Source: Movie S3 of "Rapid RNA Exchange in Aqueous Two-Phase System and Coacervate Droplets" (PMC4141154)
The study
The authors mix polymers in water so that they separate into two phases, add fluorescent RNA, and use fluorescence recovery after photobleaching (FRAP) to test how well droplets without a membrane retain RNA. There are no cells.

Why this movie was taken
It is the representative FRAP recording for one of four droplet systems, 16% dextran-sulfate (9-20 kDa)/10% PEG (8 kDa), in 50 mM Tris pH 8 and 100 mM NaCl at room temperature. Green is 5 µM of a 15-nucleotide RNA labelled with 6-FAM; bright areas are the RNA-enriched, PEG-rich phase and dark areas the dextran-sulfate-rich phase. One whole droplet, about 44 µm across, was bleached with a 488 nm laser; it is probably the dim round one left of centre, so the 0 s frame appears to follow the bleach. Single confocal view, 120 frames, printed clock 0 to 616 s (about 5 s apart). Scale bar 100 µm.

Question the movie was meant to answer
Does the fluorescence of the bleached droplet change over time and, if so, how fast and by how much compared with unbleached areas?

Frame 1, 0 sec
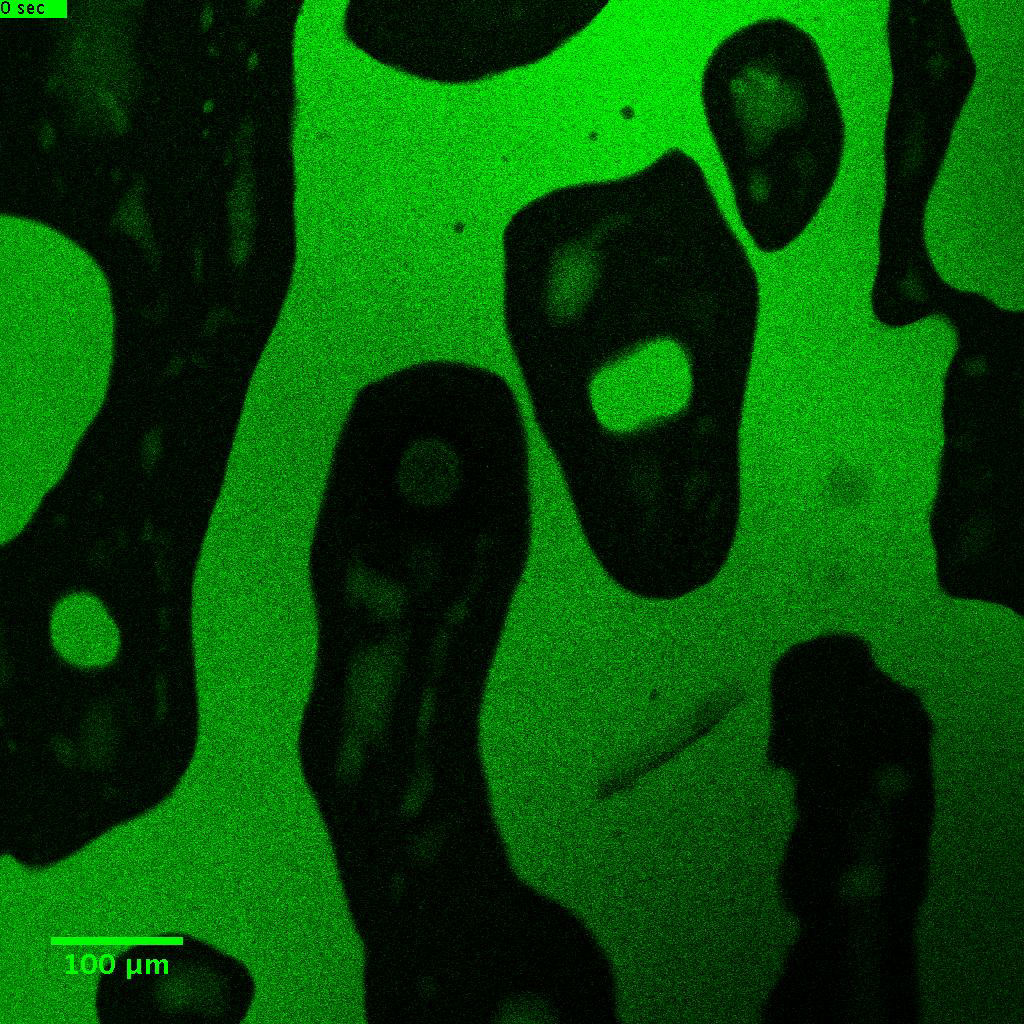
Two polymer solutions that will not mix divide this water into compartments without membranes. The short labelled RNA concentrates in the PEG-rich phase, which forms both a broad continuous region and isolated droplets inside the dextran-sulfate-rich domains. Dextran sulfate is a dense polyanion, so it probably excludes the negatively charged RNA by charge repulsion as well as by polymer crowding, and its domains are nearly dark. Partitioning of this kind is normally a dynamic balance: RNA can keep crossing the interface while the concentration difference persists.

The bleach destroys fluorescence, not RNA. Because a whole droplet was targeted, mixing inside it cannot restore the average signal; intact labelled RNA must enter from outside, crossing the RNA-poor phase, while bleached RNA leaves. Recovery would therefore report exchange, and its absence retention.

The round droplet near the tip of a dextran-sulfate-rich finger appears to be just past the bleach. It holds about a fifth of the fluorescence of the nearby continuous PEG-rich phase, slightly less at its centre than at its rim, and its rounded outline shows that the compartment survived. The dextran-sulfate-rich phase around it is depleted too: its faint signal is lowest beside the droplet and rises over tens of micrometres, whereas the surroundings of unbleached droplets show no such halo. Either the bleaching light reached this phase, or bleached strands had already begun leaving and intact ones entering. Fainter, blurred patches elsewhere in the dark phase are probably PEG-rich droplets outside the focal plane. One frame cannot give an exchange rate.

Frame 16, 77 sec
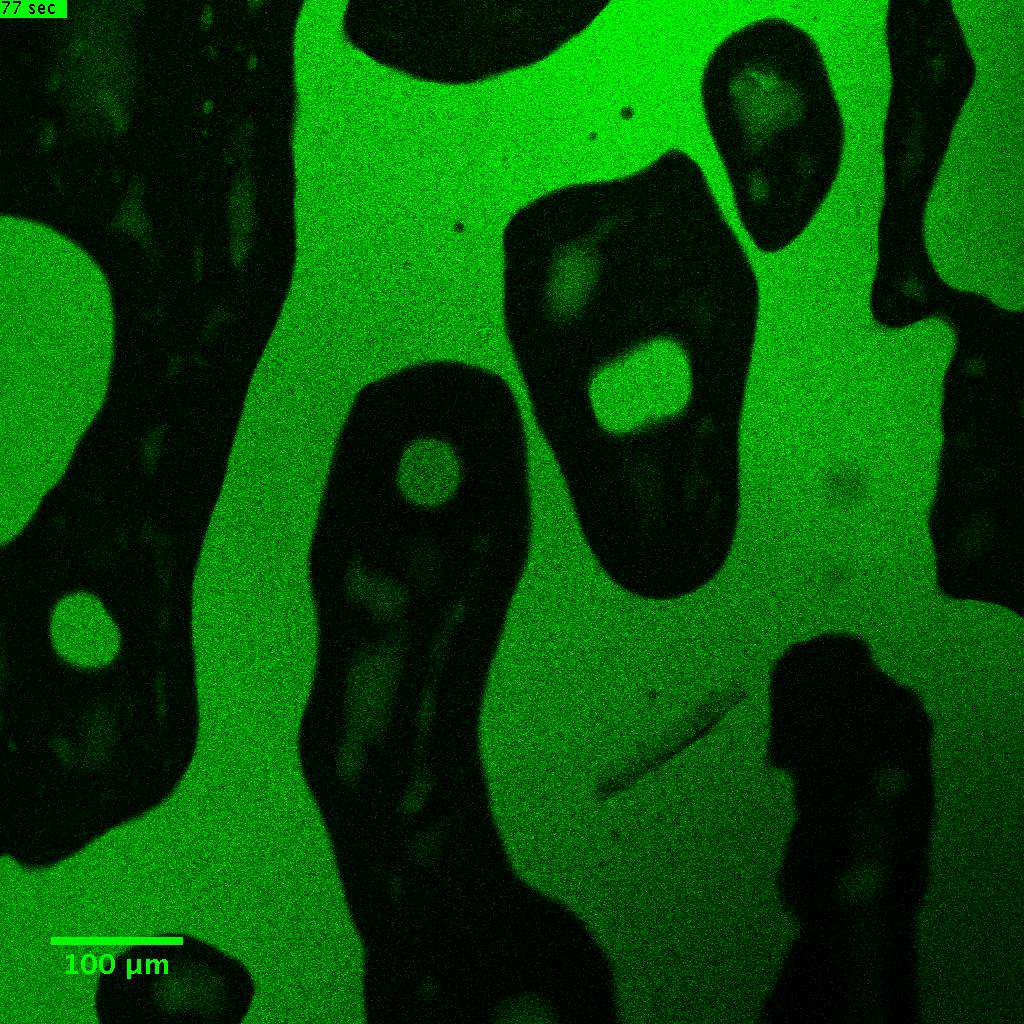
The bleached droplet is regaining intact labelled RNA from its surroundings, so this compartment exchanges RNA on a scale of tens of seconds. Its fluorescence climbs steadily, from about 20% to 66% of the nearby continuous PEG-rich phase, while its outline, position and size stay fixed and the unbleached droplets hold about the same brightness. This supports its identification as the bleached target and argues against fusion or a focus shift.

The RNA brightens the droplet almost evenly: the slightly dimmer centre left by the bleach evens out within this interval, and no bright rim advances inward. Mixing inside is therefore faster than supply. The slow step shows outside: the halo in the dextran-sulfate-rich phase refills as the droplet does, yet stays deepest near the droplet. A gradient that lasts this long probably means the droplet keeps releasing bleached strands into that phase and drawing intact ones from it. That phase can stay nearly dark while carrying RNA, because few molecules occupy it at once. A PEG-rich connection out of plane could still contribute, and some reversible dye recovery cannot be excluded.

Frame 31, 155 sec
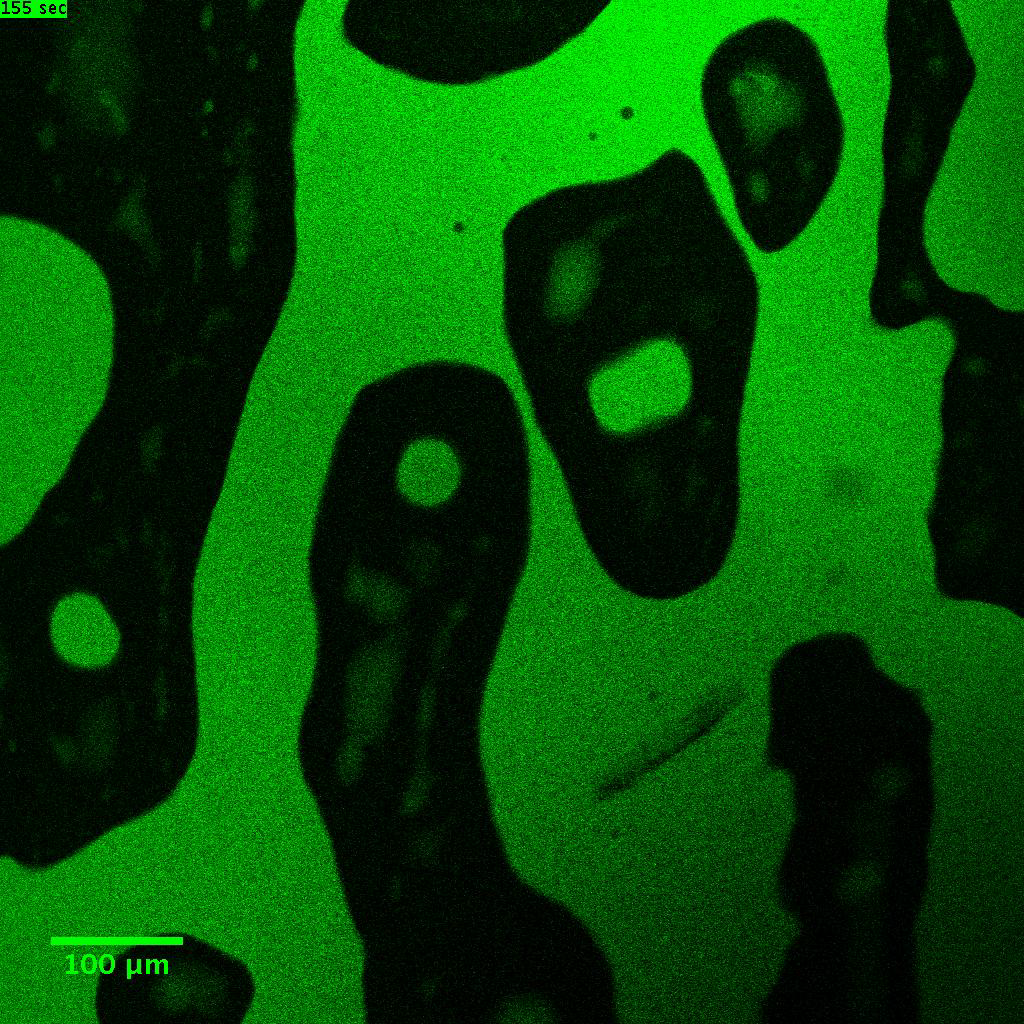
The bleached droplet keeps exchanging its RNA for intact labelled RNA. It brightens gradually from about 66% to 84% of the nearby continuous PEG-rich phase, with no sudden jump that would suggest fusion, and its outline and place do not change. It remains dimmer than the unbleached droplets in both neighbouring domains. Because illumination is uneven across the field, the nearby continuous phase is the fairer reference.

The RNA still fills the droplet evenly. A 15-nucleotide strand should mix through a droplet this size within seconds to tens of seconds, so a rise lasting minutes again points to slow supply. The halo agrees: the dextran-sulfate-rich phase beside the droplet has nearly refilled, but remains slightly poorer in labelled RNA than its later-recovering margin would need for balance. Theory for whole-droplet bleaching predicts that, when supply through the poorer phase is limiting, recovery slows in proportion to the partition ratio (PMC11424094). Here that phase is at least about tenfold dimmer than the droplets, so it delivers only a small flux to a droplet that must replace a large pool. Such a long rise, matched by the surroundings, makes reversible dye recovery a less likely main cause.

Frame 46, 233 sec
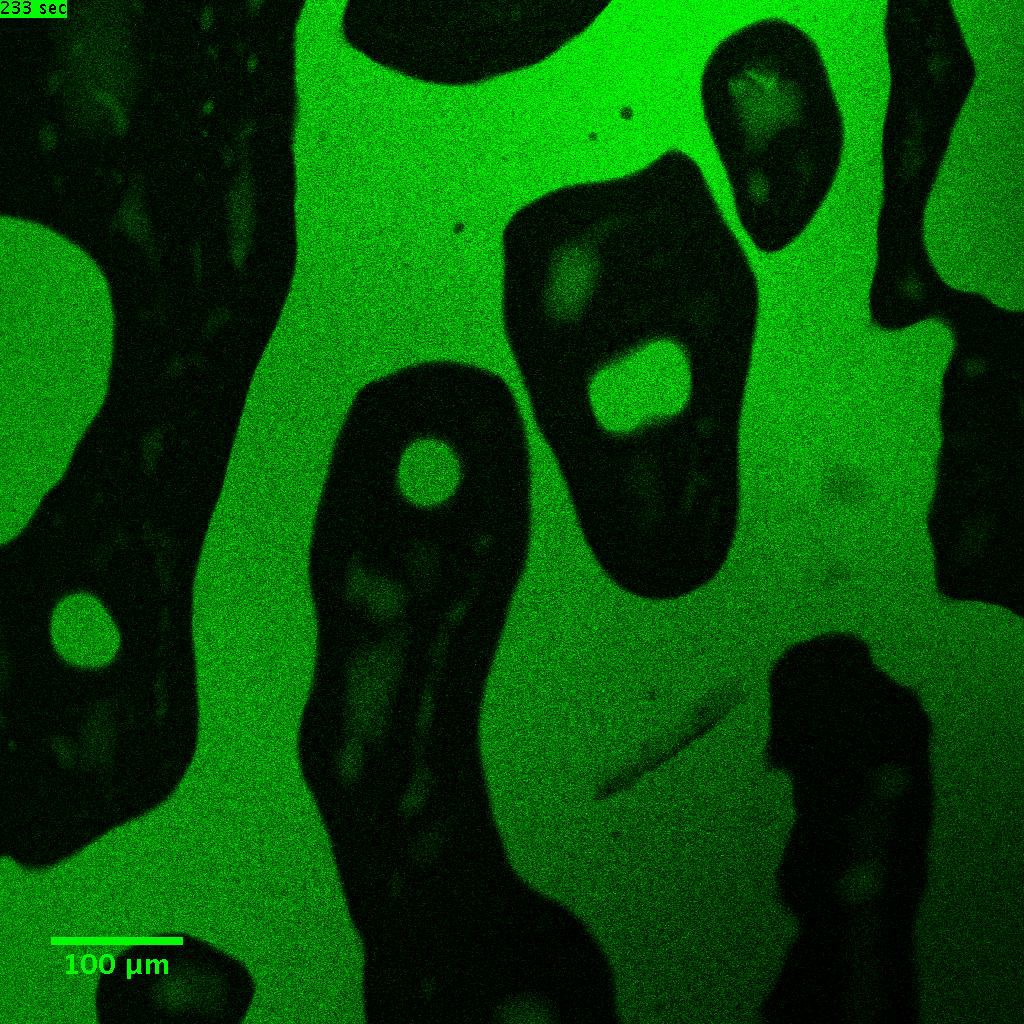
The bleached droplet is still taking in intact labelled RNA, but its net gain is slowing. It rises from about 84% to 93% of the nearby continuous PEG-rich phase, half the gain of the previous interval, and comes within about 5% of the unbleached droplet in the domain on one side. The blocky droplet on the other side is brighter, but so is the continuous phase beside it, because it lies in a more strongly lit part of the field. Slowing is expected from exchange: as intact strands make up more of the droplet's RNA, more of them leave again, so net recovery shrinks even if traffic in both directions continues. The total RNA in the droplet probably hardly changes.

The compartments themselves stay put. The droplet keeps its outline, and the blocky unbleached neighbour does not round up, as a free liquid drop would; low interfacial tension and contact with the glass probably hold it in place. RNA therefore turns over within minutes in droplets that persist longer, so a lasting boundary does not mean lasting RNA contents.

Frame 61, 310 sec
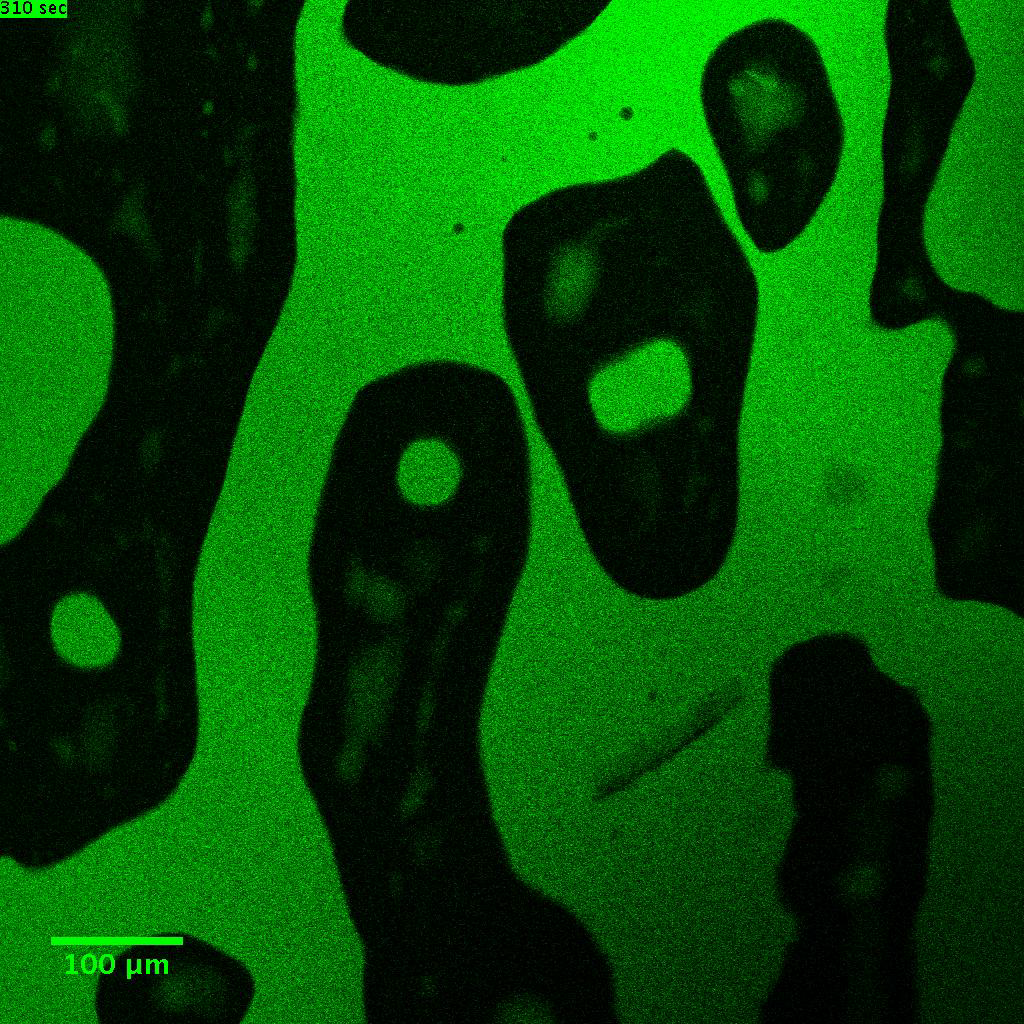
The bleached droplet is approaching balance with its surroundings but has not quite reached it: it gains only about 3% more fluorescence from 233 to 310 s, a small net entry of intact labelled RNA that stands just clear of the frame-to-frame noise. It now holds about 95% of the signal of the nearby continuous phase, so most of its RNA is free to exchange, with no large trapped fraction.

A slowing signal does not mean the traffic is stopping. Labelled strands probably still cross in both directions, but entry and exit now almost cancel. The continuous phase is a far larger pool, so bleached RNA leaving this small droplet would be diluted with little lasting effect. The unbleached droplets have changed by only a percent or two, so imaging itself is not bleaching enough RNA to create a false levelling-off. The halo in the dextran-sulfate-rich phase around the droplet has nearly vanished, as expected when the net flux dies away, but that phase stays dark: strong partitioning persists alongside the turnover.

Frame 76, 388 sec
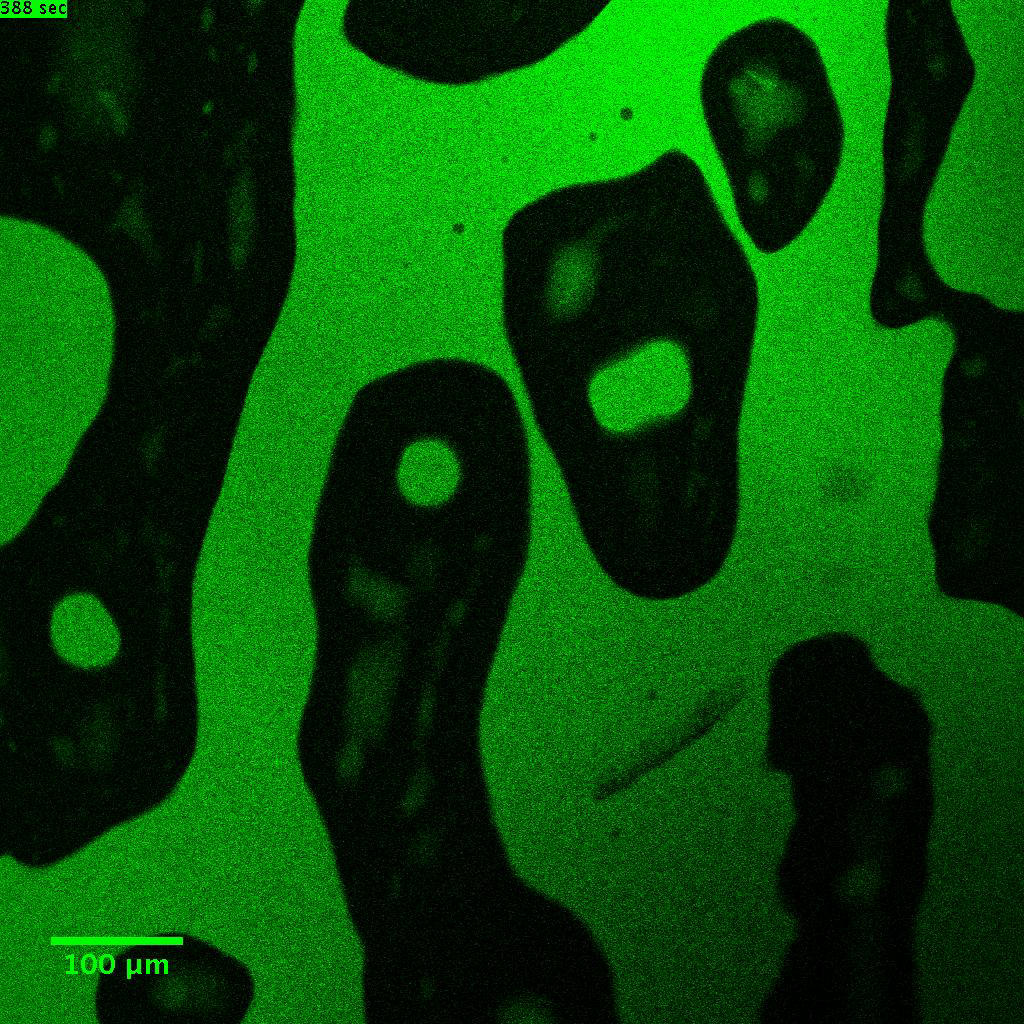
The bleached droplet makes its last small net gain of intact labelled RNA: it brightens by about 3% from 310 to 388 s, reaching about 97% of the nearby continuous PEG-rich phase. The gain is easily lost in single frames but steady across the interval.

This is a natural end point if the droplet and the continuous region are the same PEG-rich phase. At equilibrium they should hold RNA at the same concentration, and exchange should also bring them to the same proportion of bleached strands. The droplet has also caught up with the small unbleached droplet in the domain on one side. The blocky droplet on the other side is still brighter, which uneven illumination explains, because the continuous phase beside it is as bright.

The droplet keeps its outline, but near the end of the interval, at about 375 s, the tip of its dextran-sulfate-rich finger begins to push outward into the continuous phase, by about 1 µm so far. The RNA gain was under way before this movement and does not jump with it, and the dextran-sulfate-rich phase stays dark.

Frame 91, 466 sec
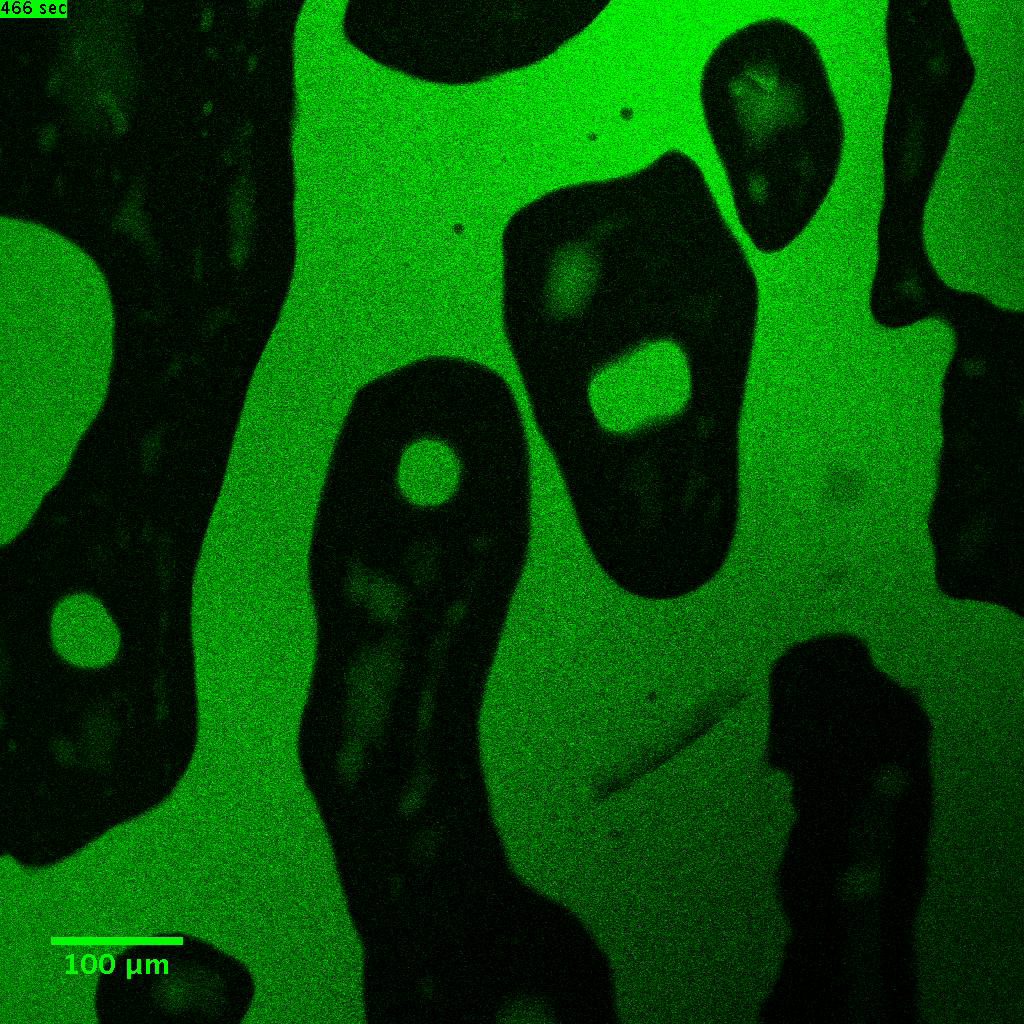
The bleached droplet is now on a plateau: from 388 to 466 s it shows no gain in fluorescence beyond the noise. Entry and exit of intact labelled RNA therefore appear balanced, although a steady signal cannot show how much RNA is still crossing.

Exchange looks nearly complete against either fair reference. The droplet is within a few percent of the nearby continuous PEG-rich phase and slightly brighter than the small unbleached droplet in the domain on one side. Only the blocky droplet on the other side is brighter, in a more strongly lit part of the field. A fraction of a few percent that exchanges very slowly could still be hidden, because the droplet's prebleach brightness is not shown.

The finger's tip keeps advancing into the continuous phase, about 2 µm further, in small steps along the half nearer the blocky droplet's domain, while the other half lags. Such jerky, piecemeal movement suggests a contact line on the glass that is pinned and then slips. The droplet inside stays in place and its signal does not respond.

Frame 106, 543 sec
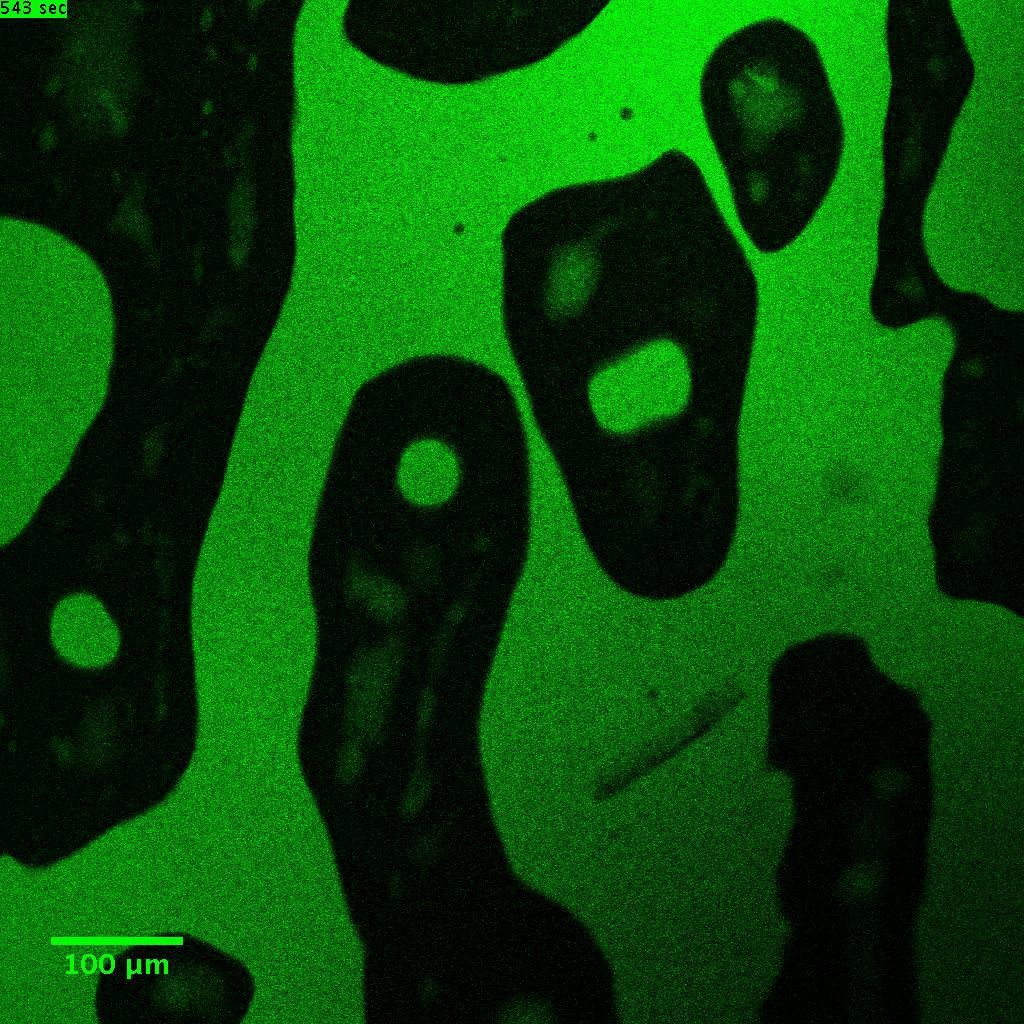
The bleached droplet remains on its plateau from 466 to 543 s: its fluorescence only flickers around a level within a few percent of the nearby continuous PEG-rich phase, so no net gain of intact labelled RNA is detectable. At the earlier pace, any freely exchanging RNA would have equilibrated by now; what difference remains is no larger than the uncertainty from uneven illumination. A trapped RNA fraction is therefore not needed to explain it.

The finger's tip completes its advance. The lagging half, away from the blocky droplet's domain, now moves outward by a few micrometres until the tip is smoothly rounded, as expected if a boundary held back on the glass relaxes under interfacial tension. The droplet neither moves nor fuses, and the phase around it stays dark.

For a protocell, such exchange would be a weakness: the phases keep RNA concentrated, but this short strand is replaced within minutes. Other work on coacervate droplets argues that exchange this fast would prevent droplets from keeping separate genetic identities (PMC11338219); this movie alone follows one strand and cannot test that.

